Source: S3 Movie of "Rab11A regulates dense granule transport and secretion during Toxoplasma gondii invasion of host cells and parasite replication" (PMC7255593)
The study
The authors examine the small GTPase Rab11A in the parasite Toxoplasma gondii, which replicates inside a vacuole in a host cell. They image tagged Rab11A in living parasites and test its role in vesicle trafficking, secretion and host cell entry.

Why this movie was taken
It is part of the basic description of where Rab11A is in replicating parasites, here during cytokinesis. The parasites (RHΔKu80 background, cultured in human foreskin fibroblasts) express mCherry-Rab11A-WT, a wild-type fusion whose level is controlled by the inducer Shield-1, and IMC3-YFP, an Inner Membrane Complex protein. No inhibitor is mentioned. Left panel: mCherry-Rab11A. Right panel: the same field, IMC3-YFP, which outlines the parasite cortex and the developing daughter buds. Both are shown in grey. The caption says arrows are drawn in the left panel. Spinning-disk confocal with a super-resolution module, 2 frames per second; 75 frames, so about 37 s if none were dropped. No printed clock or scale bar.

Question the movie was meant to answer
Where is the Rab11A signal in a dividing parasite relative to the daughter buds, and does it move or change over time?

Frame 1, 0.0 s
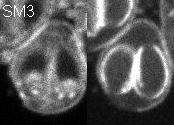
Toxoplasma divides by endodyogeny: two daughters assemble inside an intact mother, each building its own inner membrane complex (IMC) around a nucleus and organelles, then taking over the mother's plasma membrane as they emerge. IMC3 belongs to the protein meshwork beneath the IMC membranes. Rab GTPases recruit effectors to vesicles; in Toxoplasma, earlier work found that loss of Rab11A function leaves daughters with an incomplete IMC and blocks late division [PMC2622761]. The movie asks where Rab11A-bearing compartments lie relative to the daughters, and whether they move.

This mother is already well into budding. IMC3 marks two large daughters, strongest where their walls adjoin, inside the fainter maternal cortex. One daughter still looks open at one end, probably its basal end, so cytokinesis is not complete. In each daughter Rab11A is excluded from a dark area, probably the nucleus, and collects in a patch beside it, consistent with a Golgi or endosome-like compartment. Brighter puncta, perhaps vesicle clusters or forming rhoptries, sit near the opposite, presumably apical, daughter tips. Rab11A also fills the cytoplasm diffusely and lines parts of the mother's periphery. A diffuse Rab11A column separates the two nuclei, but it overlaps the adjoining IMC3 walls and the daughter cytoplasm beside them, so it does not show a pool confined between the buds. A single frame cannot show whether the puncta are moving.

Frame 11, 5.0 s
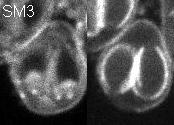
The daughters hold their Rab11A compartments in place while vesicle-sized signals shift nearby. The perinuclear patch stays beside each dark, probably nuclear, area, and the brighter puncta remain just inside the presumed apical tips: one in one daughter, two in the other, drifting only slightly. This suggests anchored organelles or docked vesicle clusters rather than freely diffusing vesicles, although Rab11A molecules could still be exchanging within them.

The mother's side near her basal end looks more dynamic. A bright Rab11A spot is distinct on or beside the cortex at about 1.5 to 2.5 s, and by 5 s one lies farther along, next to the adjoining parasite. The signal between is too weak to follow, so this may be one travelling vesicle or two that entered and left focus. In other work, Toxoplasma vesicles are carried along actin by myosin F, a plausible driver here.

IMC3 shows no measurable bud growth or closure, as expected because budding takes far longer than seconds.

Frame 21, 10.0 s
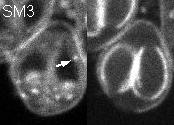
The dividing parasite now shows a Rab11A-positive vesicle, or small cluster, at one daughter's flank. At 10 s it stands out from the dark, probably nuclear, area and sits directly on that daughter's lateral IMC3 wall, well away from the apical puncta. The authors' arrow sits nearer the apical end at 9 s and farther toward the open, basal end at 10 s, implying basal movement along the bud. A faint Rab11A brightening lies on the wall just apical of this site at 9.5 s, which fits, but no distinct punctum is visible at the 9 s position, so a vesicle rising into focus is also possible. If it is travelling, the daughter's cortical cytoskeleton may guide it, perhaps to deliver membrane or protein to the growing bud; neither is shown here.

On the mother's basal side, Rab11A brightens again at 6 s at the same cortical site as at 1.5 to 2.5 s and fades by 6.5 s, while the spot beside the adjoining parasite dims in place from 5.5 s. Two sites that brighten separately now explain those spots better than one vesicle travelling between them. The perinuclear patches, apical puncta and a spot on the mother's opposite cortex hold their places, and the IMC3 scaffold is unchanged.

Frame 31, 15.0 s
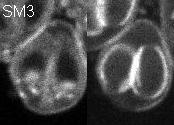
The Rab11A vesicle, or small cluster, on the daughter's flank now shows real movement. Between 10 and 10.5 s it jumps basally by about its own width, then slows to about a quarter of a width per half second, still following the curve of the daughter's IMC3 wall. It stays visible to 12 s, close to the still-open basal rim, and is gone at 12.5 s. Five successive positions on the wall support basal motion guided by the bud surface. A fast step followed by slow progress suits motor-driven transport, perhaps by myosin along actin, that then slows or tethers, although the driver is not visible and diffusion near the wall is not excluded. Rab11A may be bringing membrane or protein to the growing edge, but the loss could equally mean leaving focus, Rab11A release or fusion.

The perinuclear patches and one daughter's apical punctum stay put. The other daughter's apical puncta persist but blur, probably with focus. Outside the mother, at the junction with the neighbouring parasite, a rounded Rab11A patch becomes clearer from about 12.5 s; its owner is uncertain. The diffuse Rab11A column between the two nuclei remains, and the open IMC3 bud has not closed.

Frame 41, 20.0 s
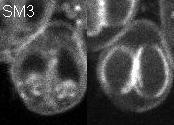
Rab11A traffic now appears beside the daughters' adjoining walls as well as on the outer flank. The column between the two nuclei carries only diffuse Rab11A until 16.5 s. By 17.5 s a compact Rab11A spot, probably a vesicle or small cluster, stands out against the adjoining IMC3 walls. It lies on the side facing the open daughter, between wall and nucleus, so it may be just inside that daughter and not in maternal cytoplasm. By 18.5 s it lies about one spot-width closer to the open basal end. It then stays at nearly the same level to 20 s, looking slightly weaker by then, perhaps through defocus.

This second basal movement beside IMC3 would fit a supply route along the buds toward their growing rims. Two short runs are too few to establish a preferred direction, and other Toxoplasma vesicles move both ways along the cell on actin [PMC7880465]. A step followed by slowing suits brief motor-driven transport or tethering, but neither motor nor fusion is visible.

The perinuclear patches and apical puncta remain anchored. Bright Rab11A spots appear by 20 s beyond the mother's basal end, probably in a neighbouring parasite. IMC3 shows no closure.

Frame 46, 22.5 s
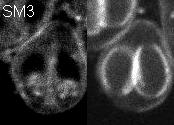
The Rab11A vesicle, or small cluster, beside the adjoining IMC3 walls now makes a short excursion and comes back. From 20 to 21 s it moves about half its width closer to the open basal end, where the authors' arrow marks it, and by 22 s part of that gain is lost. It stays compact at 20.5 to 21.5 s, so the slight weakening at 20 s is better explained by defocus than by spreading into membrane, although a second vesicle reaching the same site is possible. Small movements back and forth around one place suggest a loose tether to the bud scaffold or its associated cytoskeleton, or a motor that reverses, rather than steady transport. The blurring at 22.5 s cannot be read as fusion, because the whole Rab11A panel darkens in that frame.

The same daughter's outer flank brightens again. Rab11A appears on the IMC3 wall near the rim, where the first vesicle had slowed, at 20.5 to 21.5 s and once more at 22.5 s. This may be a second arrival or a recurring docking site.

The perinuclear patches and apical puncta remain anchored. In the probable neighbour beyond the mother's basal end, one of the two bright Rab11A spots persists and the other is lost. The IMC3 buds show no further growth or closure.

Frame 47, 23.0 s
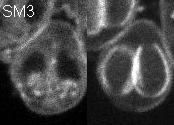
The Rab11A vesicle, or small cluster, beside the adjoining walls has survived. At 23 s it is compact again next to the dense IMC3, at nearly the same distance from the open basal end as at 22 s. The whole Rab11A panel brightens again, including the dark, probably nuclear, areas, so the change at 22.5 s was a shift in recorded intensity and not fusion or Rab11A release. If this is one vesicle, it has stayed within about one spot-width of this site for 4.5 s, which favours tethering to the bud or its cytoskeleton over free diffusion, though what holds it is not visible.

Beyond the mother's basal end, the probable neighbour's remaining bright Rab11A spot drops close to background in this frame even as the panel brightens. A single frame cannot separate departure from a brief loss of focus. The Rab11A signal on the daughter's outer wall has gone as well. The perinuclear patches, apical puncta and IMC3 buds are unchanged, as expected over half a second.

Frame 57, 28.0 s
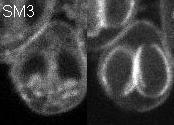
The Rab11A vesicle, or small cluster, beside the adjoining IMC3 walls is held near one place but drifts slowly back toward the apical end. It is compact at 23 to 25 s, apart from a weaker frame at 24.5 s, is diffuse at 25.5 s and compact again at 26 to 27 s. From its most basal point at 21 s to 27.5 s it moves apically by about one spot-width, while the anchored apical puncta shift by less than half of that as the cells roll slightly. If it is one vesicle, it has been retained for about 10 s since 17.5 s, which supports a loose tether; successive vesicles docking at a preferred site would look similar. By 28 s only a diffuse Rab11A column is left, which could be defocus or departure.

Other Rab11A vesicles are moving. The neighbour's bright spot is back at 23.5 to 24 s, so it had only dimmed. At 24.5 to 25 s a bright spot beside the mother's lateral border runs apically by more than its own width in half a second. From 25.5 to 26.5 s another, in the mother's cytoplasm beyond the daughter rims, moves toward her basal pole by almost two widths and fades. Traffic therefore runs both ways and also outside the buds.

The perinuclear patches and apical puncta remain anchored. IMC3 gives no evidence of closure.

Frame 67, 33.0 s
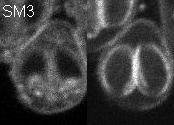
The Rab11A vesicle, or small cluster, beside the adjoining IMC3 walls leaves its holding site and moves to one daughter's basal opening. At 28.5 s the authors' arrow marks it back in view at that site. By 29 s a fainter spot lies more than one spot-width basally along the adjoining walls, and by 29.5 s it has moved about another width, into the mouth of the still-open daughter. It stays there at 30 s and is no longer distinct by 30.5 s; the column between the nuclei then carries only diffuse Rab11A through 33 s.

Frame-by-frame continuity from 28.5 s makes release of the held vesicle the likeliest reading, although the diffuse frame at 28 s leaves room for a second one. A long hold and then a run of about one second suits untethering followed by motor-driven transport. Arrival at the rim would fit delivery to the growing edge, but the final loss may be fusion, dispersal or defocus.

The perinuclear patches and apical puncta remain anchored. From about 31.5 s that daughter's IMC3 wall reaches farther across its basal opening. Closure would not be expected in seconds, and the outline of its nuclear area changes too, so a different optical section through the rim is more likely.

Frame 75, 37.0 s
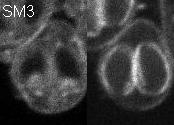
The daughters send no further resolvable Rab11A vesicle along their adjoining walls: the column between the nuclei carries only diffuse signal to 37 s. Faint Rab11A spots do appear in the mother's basal cytoplasm beyond the rims. One at 35 s lies farther from the buds than one at 35.5 s, and at 37 s one lies beside the open daughter's rim. These may be vesicles in the growth zone, but they are too weak and interrupted to link into a track. On the mother's basal side, a bright Rab11A patch returns at 36.5 to 37 s to the cortical site that brightened at 1.5 to 2.5 s and 6 s, so this looks like a recurring docking or exchange site.

The perinuclear patches stay anchored, as does one daughter's apical punctum. The other daughter's apical puncta are fainter and only intermittently resolved. The IMC3 outline of the open daughter becomes continuous across its basal end at 34 to 35 s, then partly opens again by 35.5 s. A reversal this fast means that the section through the rim is changing, so it is not evidence of closure.

Over the movie, then, stable Rab11A compartments inside the daughters coexist with a small mobile pool that moves mainly basally along the buds but also apically and through maternal cytoplasm. Delivery to the rims remains an inference.

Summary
Toxoplasma builds two daughters inside a living mother, each enclosed by a growing inner membrane complex (IMC), while Rab11A-bearing compartments handle membrane traffic. From 0 s, IMC3 marks two large buds inside the fainter maternal cortex, one of them visibly open basally. Each bud holds a Rab11A patch beside a dark, probably nuclear, area and brighter puncta near its presumed apical tip. These compartments stay in place to 37 s, so they are probably organelles or docked vesicle clusters.

A smaller Rab11A pool moves. From 10 to 12 s a vesicle or small cluster travels basally along the open daughter's outer IMC3 wall, fast and then slowly. A second appears beside the adjoining walls at 17.5 s, steps basally, is held within about one and a half spot-widths while it drifts slowly back apically to 27.5 s, then runs at 28.5 to 29.5 s into the mouth of the open daughter and fades after 30 s. Other spots run apically along the mother's border at 24.5 to 25 s and toward her basal pole at 25.5 to 26.5 s. Guided delivery to the growing rims is plausible, but no motor, fusion or bud growth was seen. The open rim looks closed at 34 to 35 s and then partly reopens, so closure could not be judged.

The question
The movie answers the location part clearly and the motion part partly. Rab11A lies inside the daughters, as perinuclear patches and apical puncta, and also along their IMC3 walls, in maternal cytoplasm beyond the rims and at the maternal periphery. A diffuse column between the nuclei overlaps the adjoining walls, so it cannot be assigned to the space between the buds. The large compartments persist from 0 to 37 s with little movement. Some small vesicles do move, mainly basally along the buds (10 to 12 s, 17.5 to 18.5 s, 28.5 to 29.5 s), but not only in that direction. Changes in optical section, a one-frame intensity drop and gaps in tracking leave their identity and fate uncertain.

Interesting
First, a Rab11A vesicle seems to be held for about 10 s beside the adjoining IMC3 walls and then released toward one daughter's rim. This could be a loose tether to the bud scaffold, or successive vesicles docking there. I am fairly sure of the retention site and final run, and less sure that it is one vesicle throughout. Fast volumetric imaging of dividing parasites, with actin disrupted or myosin F depleted, would test it.

Second, some cortical sites light up repeatedly: the open daughter's outer wall near its rim (10.5 to 11 s, 20.5 to 22.5 s) and one place on the mother's basal side (1.5 to 2.5 s, 6 s, 36.5 to 37 s). They could be preferred docking or fusion sites, or places where the section happens to graze traffic. The recurrence is fairly certain and its meaning is not. Imaging secreted cargo or an exocyst component with Rab11A would help.

Third, the daughters differ in their apical puncta: one shows a single punctum, the other two. They could be forming rhoptries, since Rab11A has been reported to associate with rhoptries [PMC2622761], or other vesicle stores. Their persistence is fairly certain, but the unequal number may reflect the optical section. Z-stacks with rhoptry, microneme and endosomal markers, plus photobleaching for exchange, would help.

